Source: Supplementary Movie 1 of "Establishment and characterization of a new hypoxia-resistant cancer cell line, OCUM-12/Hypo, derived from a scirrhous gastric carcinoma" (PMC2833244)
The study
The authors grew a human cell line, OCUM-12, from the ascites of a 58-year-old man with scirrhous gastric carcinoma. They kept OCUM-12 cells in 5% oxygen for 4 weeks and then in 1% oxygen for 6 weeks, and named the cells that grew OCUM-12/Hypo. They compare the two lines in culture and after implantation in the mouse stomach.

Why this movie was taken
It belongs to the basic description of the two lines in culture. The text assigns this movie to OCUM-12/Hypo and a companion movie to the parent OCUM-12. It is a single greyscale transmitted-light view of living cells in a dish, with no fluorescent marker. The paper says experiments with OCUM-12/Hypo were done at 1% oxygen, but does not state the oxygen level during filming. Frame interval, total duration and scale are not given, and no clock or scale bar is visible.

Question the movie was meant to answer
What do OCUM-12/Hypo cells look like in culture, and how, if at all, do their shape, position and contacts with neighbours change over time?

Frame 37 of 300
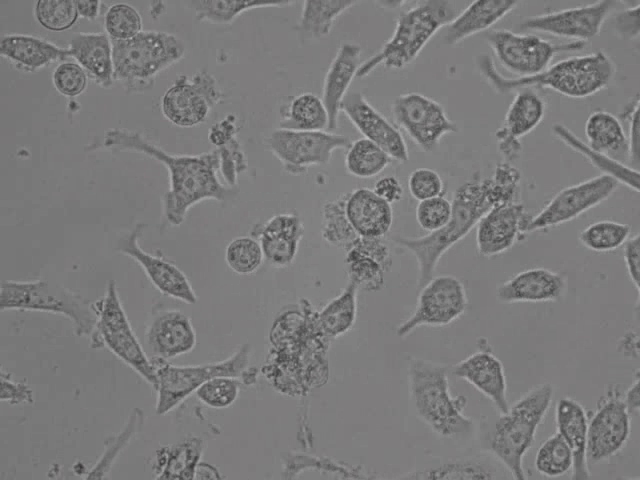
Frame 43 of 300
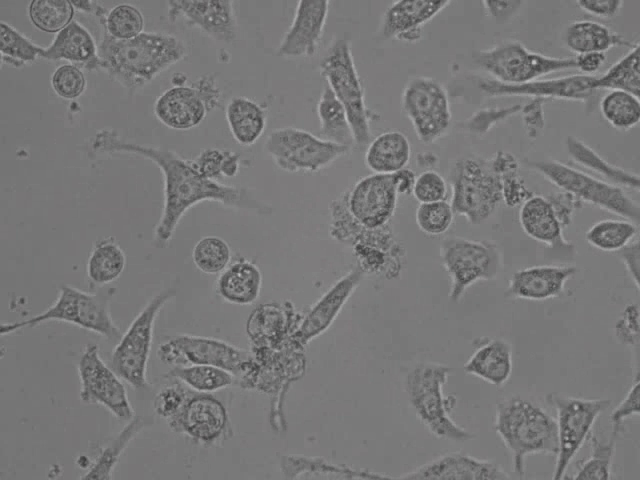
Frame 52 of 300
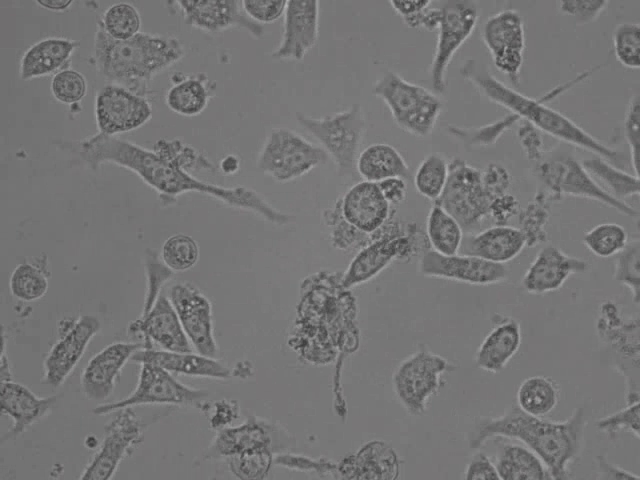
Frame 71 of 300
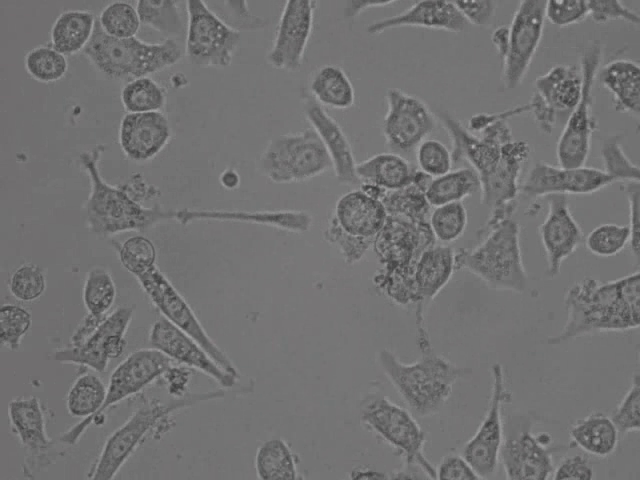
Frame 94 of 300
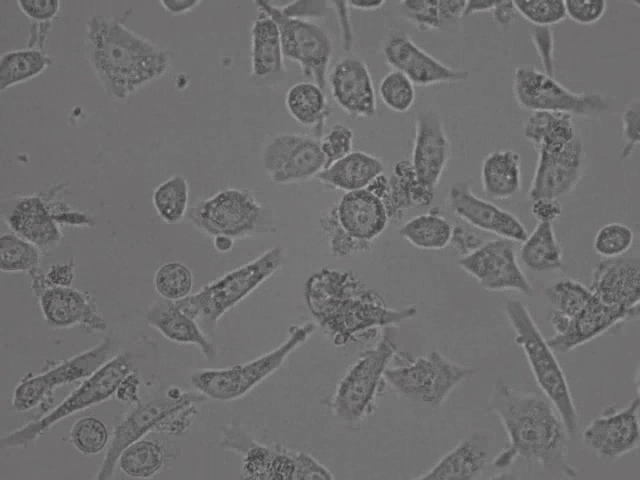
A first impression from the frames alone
Cells that handle granular remains repeatedly become the next remains. Seen: the left cell that gathers granular strands (37-52) breaks into knobs by about 102-122. A long spindle then works against those knobs (145-178), collapses at 205-215 and balloons. Later, a cell pressed against the granular pile by the central flat cell (230-255) becomes grape-like by about 272-289, and a round cell held against another granular clump (238-275) breaks up near 281. So four apparent deaths share prior prolonged contact with debris. Known: dying cells can release factors that kill or sensitise neighbours. Inference: death could spread locally through cargo or death signals. The rival reading is coincidence, because debris is common and most cells touch it at some time, and many that do survive.

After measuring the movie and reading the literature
Dying cells had touched debris; survivors had too
In this film of stomach cancer cells, 7 of 10 cells seen to die had been touching remains of dead cells beforehand, but so were 45 of 89 living cells counted in two still pictures, so the film does not show that remains pass death on, though it is too small to rule it out.

The test that would settle this, following every cell and comparing death in carriers and non-carriers, was not done; nor can the film test cause. What I have is an unblinded census by eye.

The first reader saw four cells that handled granular remains and later became remains, and suggested that death might spread locally. Three of the four are clear. The file holds 100 distinct pictures, each shown about three times. The left cell carries granular material from about frame 37, loses its tail at 94 and is a mass of knobs by 103. The spindle lying against these knobs collapses at 205, one end grape-like, the body ballooning by 212-218. The right-hand cell, loaded while flat, rounds by about 238-244 and bursts at 277-283. The fourth is unresolved: the pile beside the central flat cell grows while a spread cell slides off it.

Contact, however, is ordinary. In two stills 45 of 89 live cells touched or carried debris. Among deaths found by eye, 7 of 10, or 6 of 9 without the doubtful case, had contact about 30 frames earlier; neither differs clearly from half (P = 0.18 and 0.27). Against my reading, every odds ratio is above 1, and some other choices (7 of 9, or the four picked cases, against frame 103 alone) reach P of about 0.04. Power for a three-fold effect is about a quarter. So an excess is not shown, and not excluded.

Single cells help. One with no visible debris from 136 to 157 rounds, blebs and is grape-like by 181. A second, which balloons at 280, is weaker evidence: it had small knobs and may have touched remains earlier. Two carriers outlast most of the film; one becomes two cells at 202. In the parent-line movie, cells against granular clumps stay intact, though deaths there were not counted.

The best-supported account is coincidence: motile cells in a debris-rich dish often meet remains, and some die. This is inference, at about 75%.

The paper uses the movies for motility and measures apoptosis by flow cytometry; the passages and Figures 2 and 6 say nothing on carriers' fate. Apoptotic bodies are reported to propagate apoptosis in kidney cells, and death-induced death is known in fly and mouse. Even a true effect would be a new case of a known kind. Labelled debris, a caspase reporter and matched non-carriers would decide it.

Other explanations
1. Local passing-on of death from remains, by cargo or signals (about 13%). For: three clear carrier deaths; odds ratio about 2; precedent (PMC3779319, PMC10138416). Against: one clean non-contact death, long-lived carriers, no significant excess, intact contacting cells in the parent movie. No causal test possible here.
2. Shared cause or reversed order (about 8%): local stress, or failing cells holding debris longer. For: case 4 was flat, loaded and slow for long. Against: the spindle in case 2 was elongated with a clear nucleus up to 202. Not separable here.
3. Mistaken identity, material unloaded from a living cell (about 3% for the whole pattern, about 50% for case 3 alone). For: a check. Against: cases 1, 2 and 4 are clear.
4. Imaging artefact (about 1% or less for cases 1, 2, 4): repeated frames and drift do not make knobs or balloons.

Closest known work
Nearest: PMC10138416 (opened, passages): cites its authors' finding that apoptotic bodies from HK-2 kidney cells propagate apoptosis to naive HK-2 cells. Same: remains of dead cells as carriers of death. Differs: collected bodies, other cell type; the original paper was not opened.
PMC3779319 (opened, passages): apoptosis-induced apoptosis through Eiger/TNF and JNK in fly wing disc; TNF-alpha in mouse hair follicle. Same: death causing death. Differs: causally tested, acts at a distance, no debris carrying.
PMC12528690 (opened, passages): substrate-bound remains of apoptotic cells are taken up by phagocytes and can pass on virus; the passages read do not report handlers dying.
Not opened, search entries only: PMC6695441 (non-professional phagocytosis is general), PMC11639682 (ferroptotic trigger waves), PMC8590049 (apoptotic stress protecting neighbours).
Left as new: nothing established; only an untested possibility in this cell line.

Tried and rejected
Considered an automatic debris mask from local texture but did not build it, because healthy granular cells look similar. Full tracking was not attempted; cells move far between the 100 distinct pictures. Used a by-eye count at a fixed lag instead. First counted case 3 as a death, then treated it as unresolved after enlarging every picture; the result is reported both ways. Also computed 7/9, 8/11 and 4/4 and three backgrounds: 7/9 and 4/4 against 44% fall below 0.05, the rest do not. No common contact-to-death delay in three cases. Frames 64, 205 and 235 were viewed but not counted.

